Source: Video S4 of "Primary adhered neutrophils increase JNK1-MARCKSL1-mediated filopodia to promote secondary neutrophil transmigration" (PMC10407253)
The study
The authors use cultured human umbilical vein endothelial cells (HUVECs), inflamed with TNFα, to study how the endothelial surface and endothelial kinase signalling relate to neutrophils adhering to and crossing the monolayer.

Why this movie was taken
It is part of the basic description of the living endothelial surface. HUVECs stably expressing ICAM-1-GFP (an adhesion molecule for leukocytes) and LifeAct-mCherry (F-actin) were treated with TNFα for 24 h and imaged by lattice light-sheet microscopy (z-step 0.211 µm). Only the ICAM-1 channel (green) is shown here, as a single 3D view; F-actin is not displayed. According to the methods, neutrophils were added only to a different set of cells, so none are expected here. Scale bar 5 µm. The printed clock runs from 0 to 29 s, but the legend gives a total of 150 s and the methods an interval of about 7.5 s, so the true time scale is uncertain. Many file frames are repeats.

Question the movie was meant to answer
What does the ICAM-1-labelled surface of inflamed endothelial cells look like in 3D, and does its shape change over time, and if so where and how?

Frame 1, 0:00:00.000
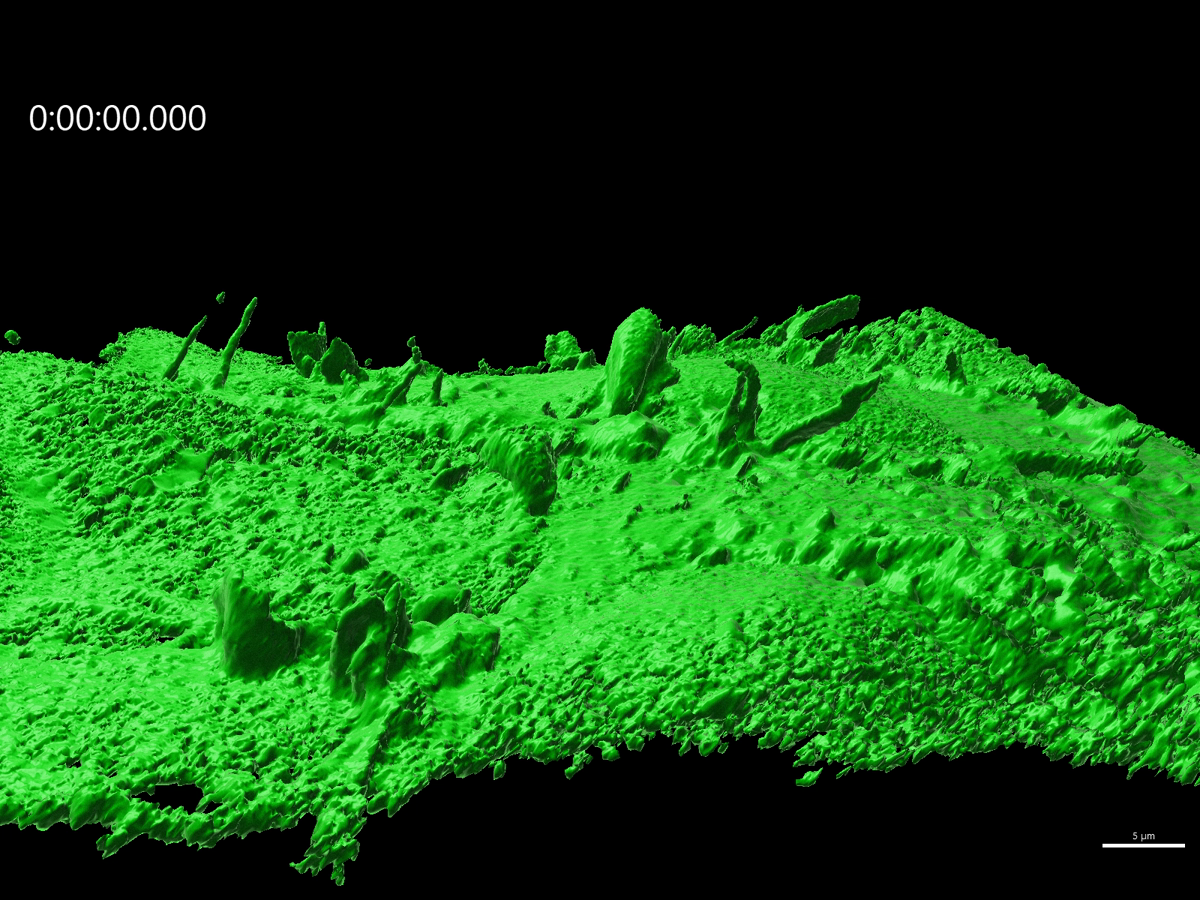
Inflamed endothelial cells present ICAM-1 on their apical membrane, the face that would meet flowing blood, where neutrophils bind it through the β2 integrins LFA-1 and Mac-1. TNFα normally raises endogenous ICAM-1 through NF-κB, but this GFP fusion is stably expressed, so it shows where the membrane carries ICAM-1 rather than how strongly the gene was induced. In other work, ICAM-1's short cytoplasmic tail couples to actin through ERM proteins and α-actinin, which helps place it on actin-supported protrusions. With no neutrophils added, the movie asks what shape this surface takes on its own and which parts move.

After 24 h of TNFα, the surface is far from flat. The cells raise slender fingers, filopodium- or large microvillus-like, and broad upright sheets resembling ruffles, several micrometres tall by the scale bar. These are clustered: one group of curved sheets stands in the foreground and another group of fingers and flaps lies toward the rear, while much of the membrane between bears only low, closely packed bumps. The bumps may be short microvilli, though surface thresholding could exaggerate them, and could also make a thin finger tip look detached. Broad swells probably mark thicker cell bodies; cell borders cannot be assigned confidently. One frame cannot show which protrusions are moving.

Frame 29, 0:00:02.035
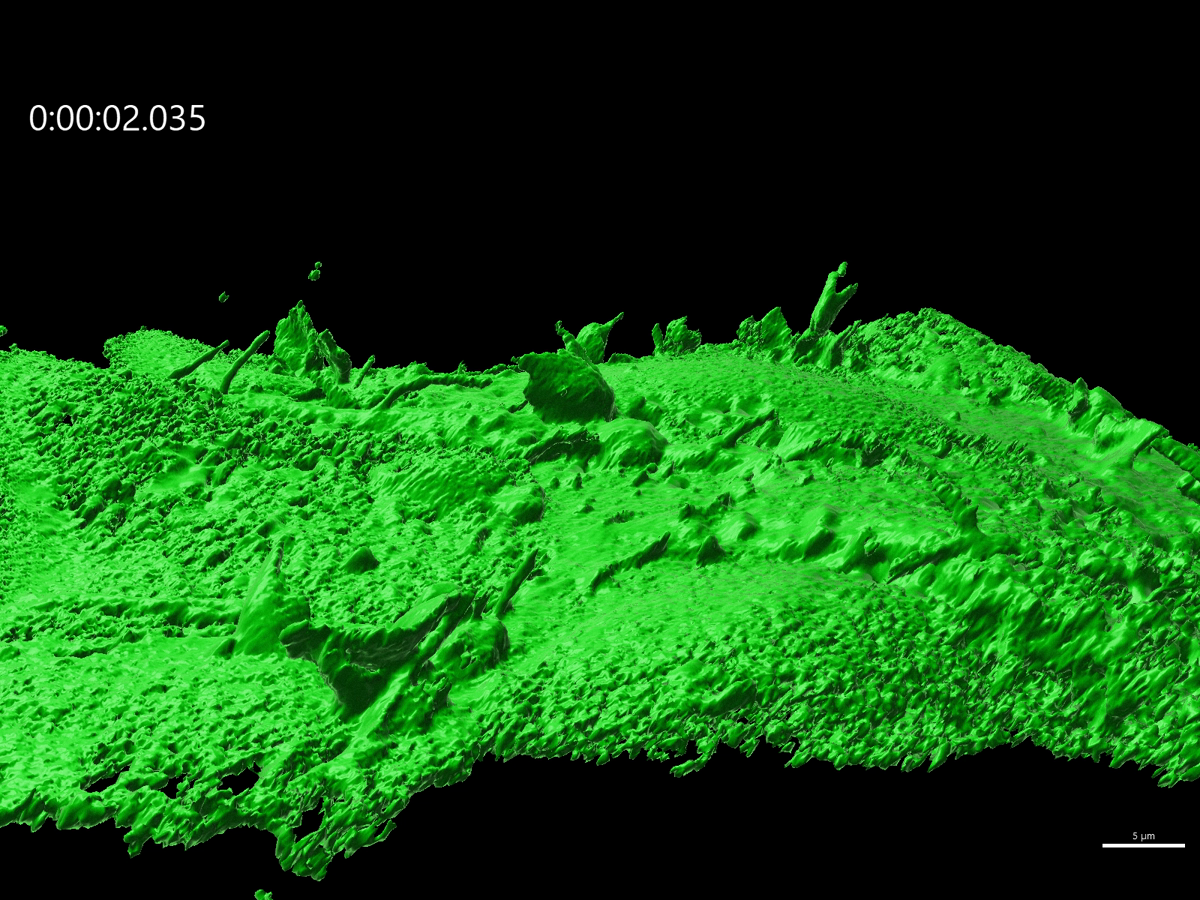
The inflamed cells are reshaping their tall protrusions while the cell bodies beneath hold still, so the activity lies in local membrane folds, not in whole-cell movement. In two abrupt steps, presumably successive volumes, the separate foreground sheets widen into a cupped, nearly continuous fold with fingers alongside, and the left sheet narrows to a point. Toward the rear, the large upright flap becomes a broader, lower sheet, the two slender fingers lean toward the surface, and a pair of tall projections nearby disappears by the first step. The curved lip at mid-surface sinks to a low swell, while a thin ridge appears on the neighbouring bulge. Protrusions therefore rise and subside side by side.

In other cells, Rac1 and Arp2/3 drive such ruffles and bundled actin stiffens fingers, so actin turnover is probably at work here; some leaning could be passive bending. The low bumps persist as a texture, but individual bumps cannot be followed between volumes.

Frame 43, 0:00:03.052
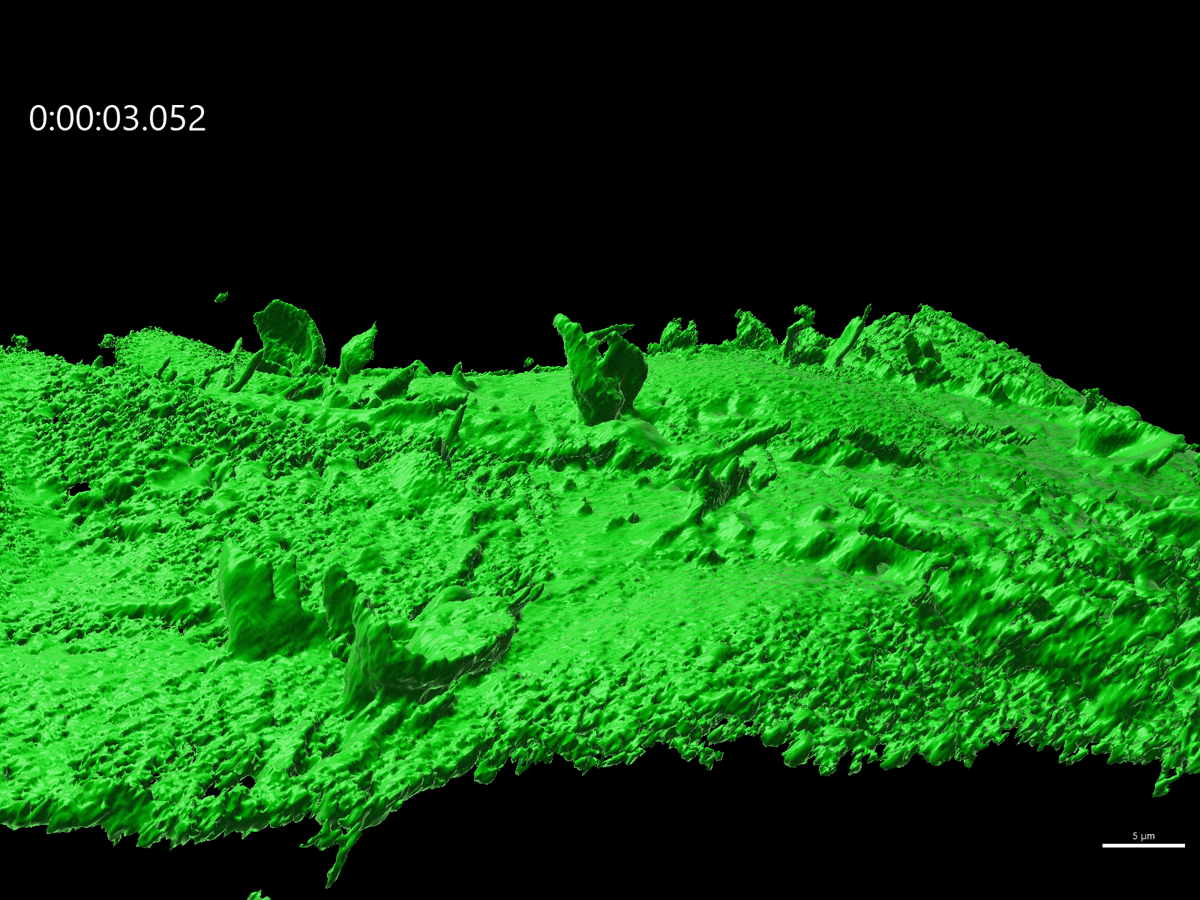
The inflamed cells rebuild their tall protrusions at sites they were already using, in one abrupt step that probably separates two volumes. In the foreground, the pointed sheet becomes a broad upright wall with a notched top, while the cupped fold opens into a curved rim around a shallow floor, high on one side and low on the other. The slanted finger beside it is largely lost. Toward the rear, the ragged flap becomes a smooth rounded sheet with a small leaf beside it, the mid-surface sheet stands taller and cups, and the forked projection gives way to shorter ones.

If volumes are about 7.5 s apart, micrometre-scale changes per step fit fast actin assembly and disassembly, though folding could contribute. Reuse of the same sites suggests persistent local actin activity, perhaps Rac1-driven. The curved rim resembles a circular dorsal ruffle or an early macropinocytic cup, but no closure or uptake is visible. The broad cell contours hold.

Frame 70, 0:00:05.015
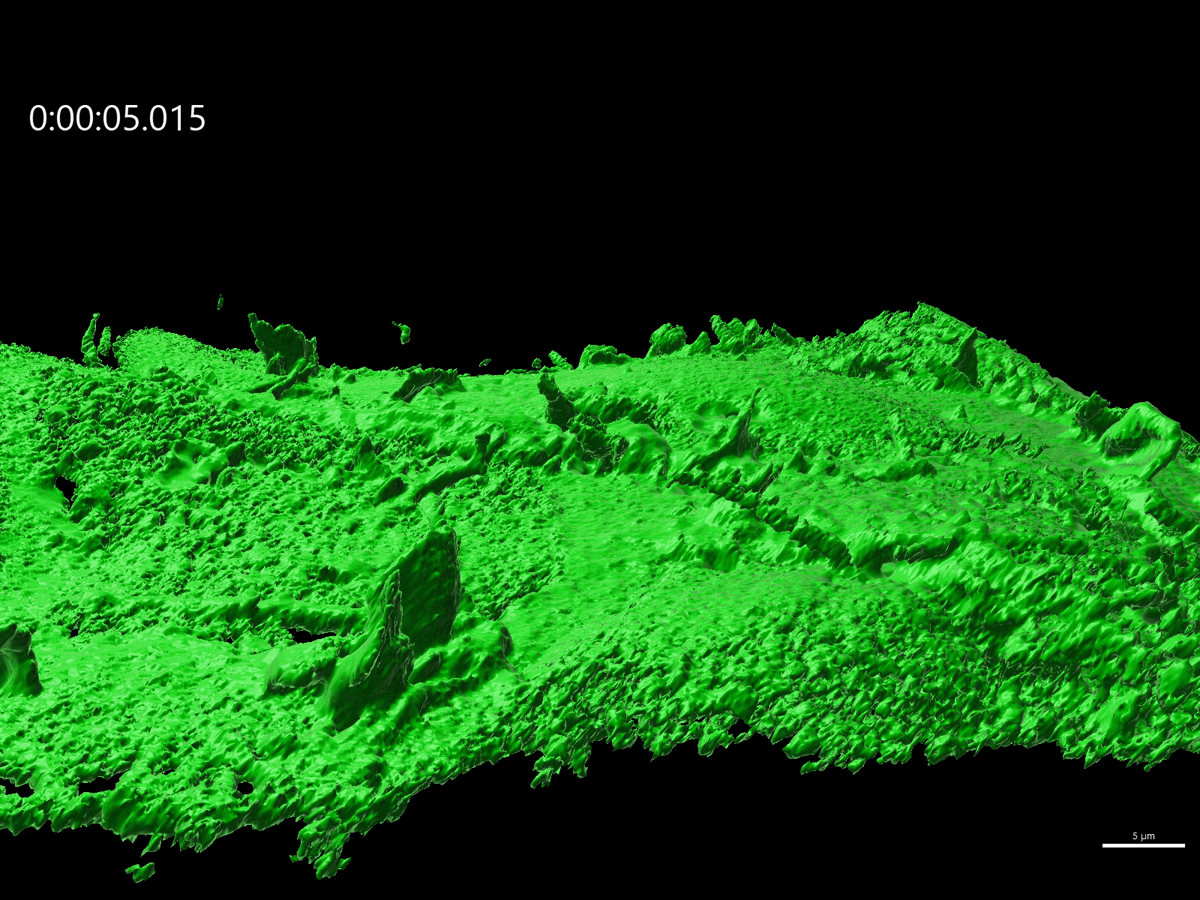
The inflamed cells keep turning over their tall ICAM-1-bearing folds in two further abrupt steps. The shallow foreground rim first rises into a deep cup with two steep walls while its notched neighbour shrinks. One tall, folded sheet then stands in the cup's place, and the neighbour is reduced to a low fold. The walls may have come together, or one may have collapsed; volumes this far apart cannot decide, and no enclosed vesicle is visible, so macropinocytosis remains only a possibility.

Toward mid-surface, a long finger rises and is replaced by a low ridge one step later, as if it had fallen over or retracted. The nearby upright sheet curls into an arch, then subsides to a ragged stub. Meanwhile a curved rim grows on the far flank, and a low linear ridge, perhaps a fold or cell border, becomes clearer. Such brief lifetimes fit rapid actin assembly and disassembly, which would carry ICAM-1 out from the surface and back, while the cell bodies hold their contours.

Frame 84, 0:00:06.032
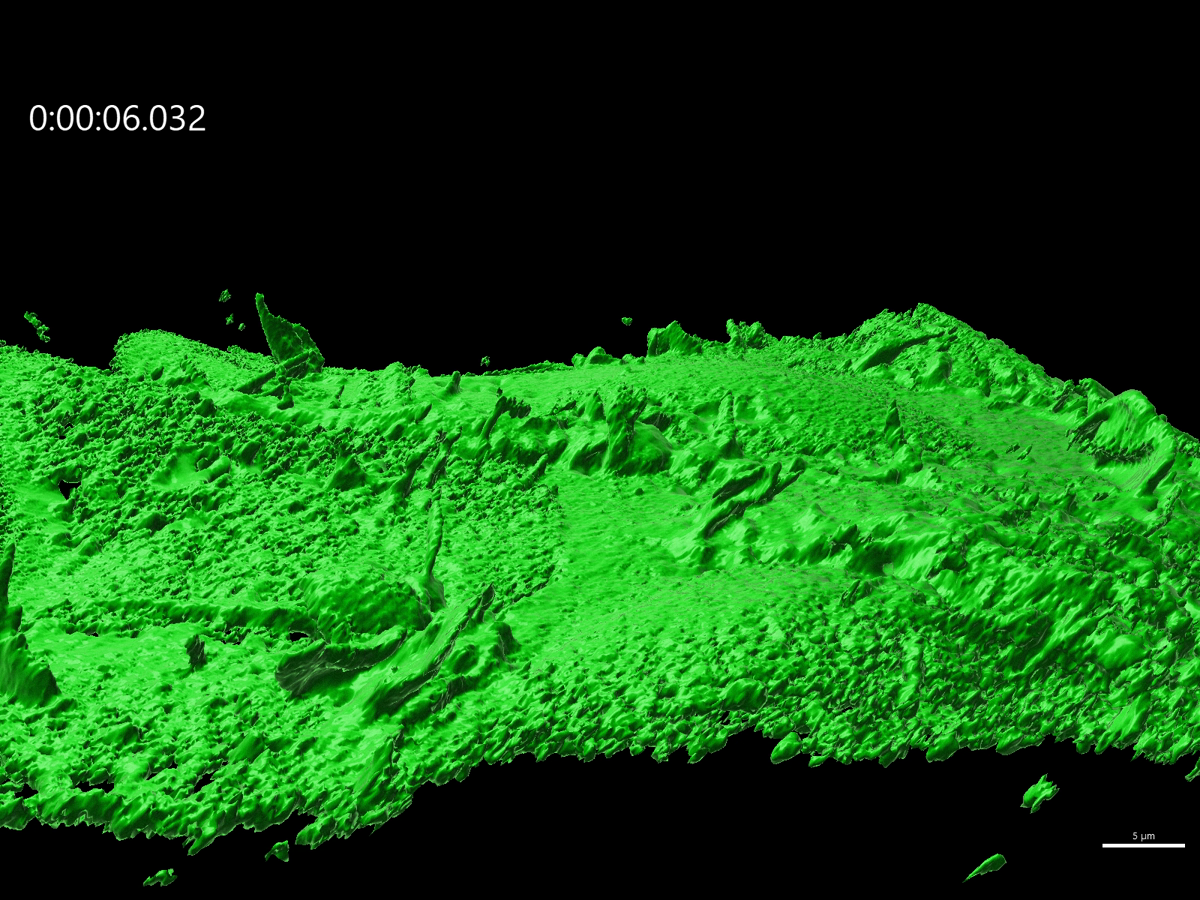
The tallest foreground fold collapses in a single abrupt step, and the cells are already building elsewhere. The upright sheet gives way to long, low ridges that splay from the same base and lie close to the surface, while a slender finger several micrometres tall stands just behind them. Because much membrane remains as elongated folds, the sheet probably opened or toppled rather than being fully withdrawn, though retraction plus new growth between volumes is also possible. ICAM-1 alone cannot say whether loss of actin support started the fall. No cup or vesicle is left in view, so uptake gains no support.

Growth and loss still run side by side: the neighbouring foreground fold rises into a pointed sheet, the rear flap narrows to a tall blade, and the paired rear fingers largely vanish. The long mid-surface ridge breaks up into short, slanted folds, so my suggestion that it was a cell border now looks less likely than a transient fold. The broad cell contours still hold.

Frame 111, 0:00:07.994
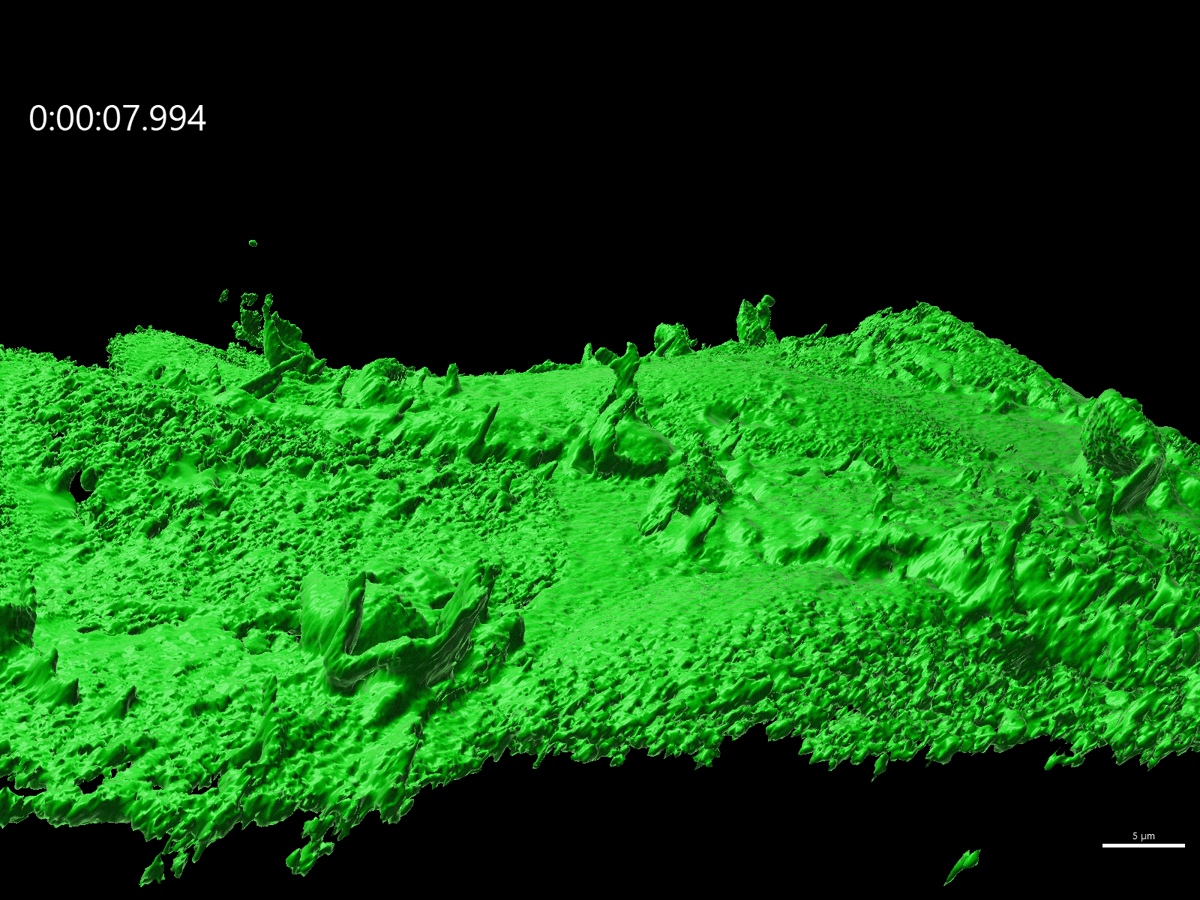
The cells rebuild a cup at the foreground site where the tall fold had just collapsed, so that collapse was one phase of repeated activity at the site. In one abrupt step, the splayed ridges give way to two upright walls joined by a low front lip, while the slender finger and the long low ridge beside them disappear. The same membrane may have been lifted again by new actin assembly, or swung upright; volumes this far apart cannot separate these. The cup is open, so uptake is still not shown.

Elsewhere, a forked projection rises from the mid-surface cluster, the slanted folds beside it become a ragged tuft, and a finger and an upright sheet grow on the far flank. The pointed foreground neighbour shrinks to stubs with a flap behind. The rear blade looks ragged, perhaps because thin membrane falls below the rendering threshold, which could also explain the enlarged gap in the surface. Cell contours still hold, which again points to local cortical control.

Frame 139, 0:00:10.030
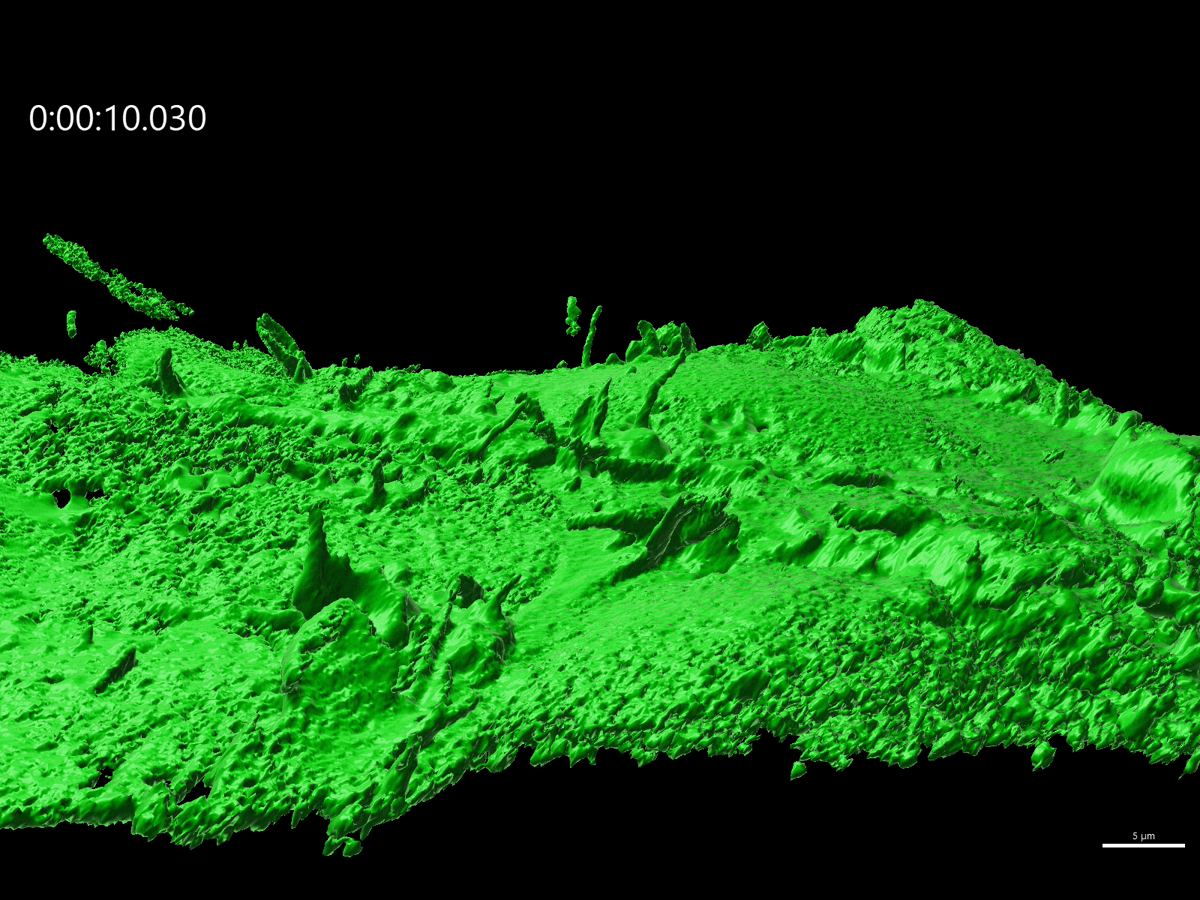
The foreground cup proves to be a passing stage: its walls give way to one broad sheet, perhaps 10 µm tall, the largest fold so far. One step later the sheet leans away from the foreground, with fingers beside it and a bumpy mound at its base. By the next step only a pointed remnant, the mound and some fingers remain. The walls may have merged, or one may have grown as the other withdrew. The sheet leans before it is lost, so it probably toppled, though retraction could follow the same path. A companion view of this field with LifeAct shows little F-actin in the sheet itself, so either its actin is thin or its cell makes less LifeAct, and failing actin support remains a guess. No closed vesicle appears, so a ruffle cycle fits better than completed uptake.

Mid-surface, the forked projection resolves into separate fingers that tilt low and are then replaced by upright ones, while the ragged tuft becomes a folded sheet with low ridges. A smooth basin opens on the far flank. The elongated piece above the rear is probably a sheet whose thin connection falls below threshold. Cell contours still hold, so this remains local cortical remodelling, without neutrophils.

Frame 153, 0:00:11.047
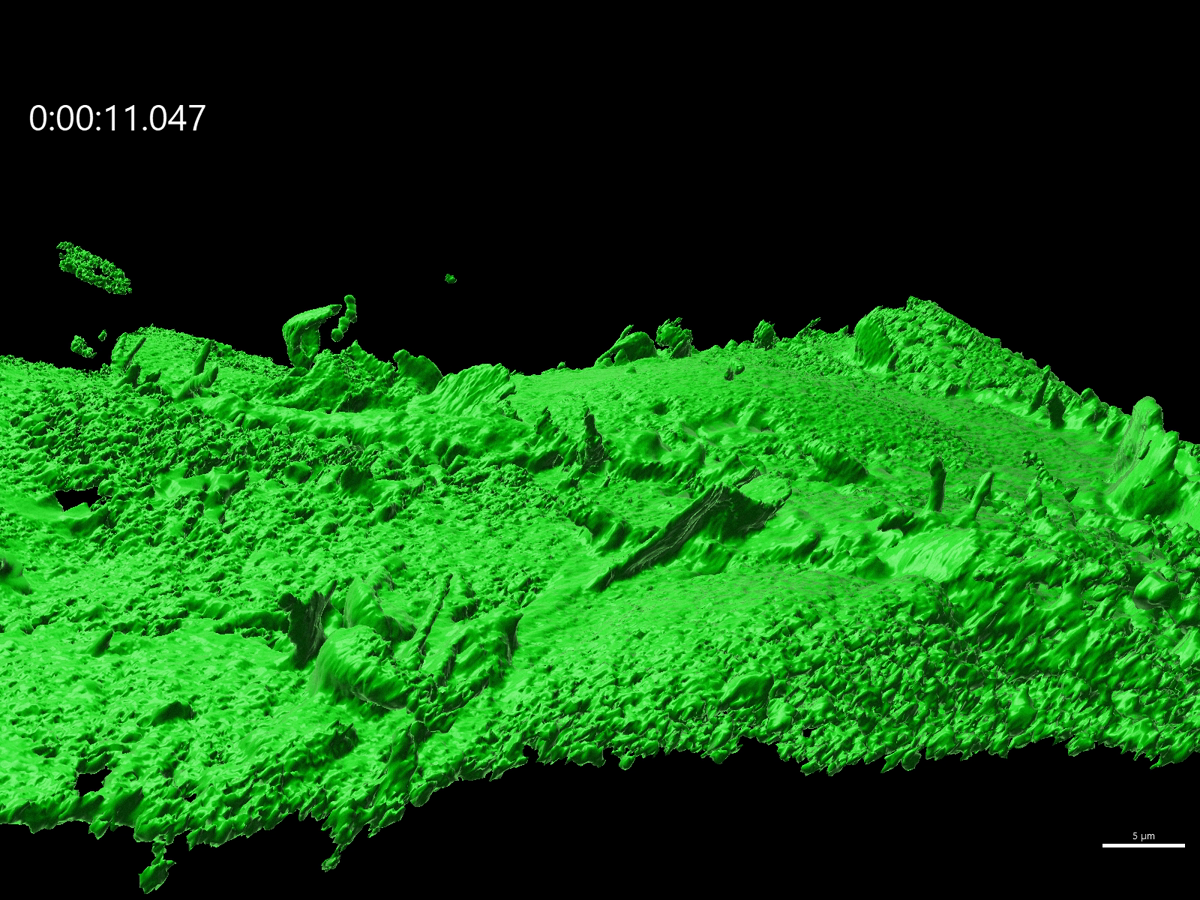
In one abrupt step the cells shift their tall folding from the foreground toward the rear and far flank, so each site appears to rise and fall on its own schedule. In the foreground, the pointed remnant shrinks to a ragged stub and the bumpy mound gives way to a smooth, curled fold. The mound was therefore probably collapsed ruffle membrane, not cell body, and some of it may be lifting again.

Toward the rear, the upright blade is replaced by a hooked sheet with a beaded finger beside it, and a row of broad flaps appears on membrane that was nearly flat. On the far flank, the smooth basin gives way to upright walls, which suggests it was the hollow of a developing ruffle or cup; no closure is seen. Mid-surface, most slanted fingers vanish while the folded sheet extends into a long, low ridge. New Arp2/3-driven actin assembly could raise the flaps this quickly, though unfolding of existing membrane may contribute.

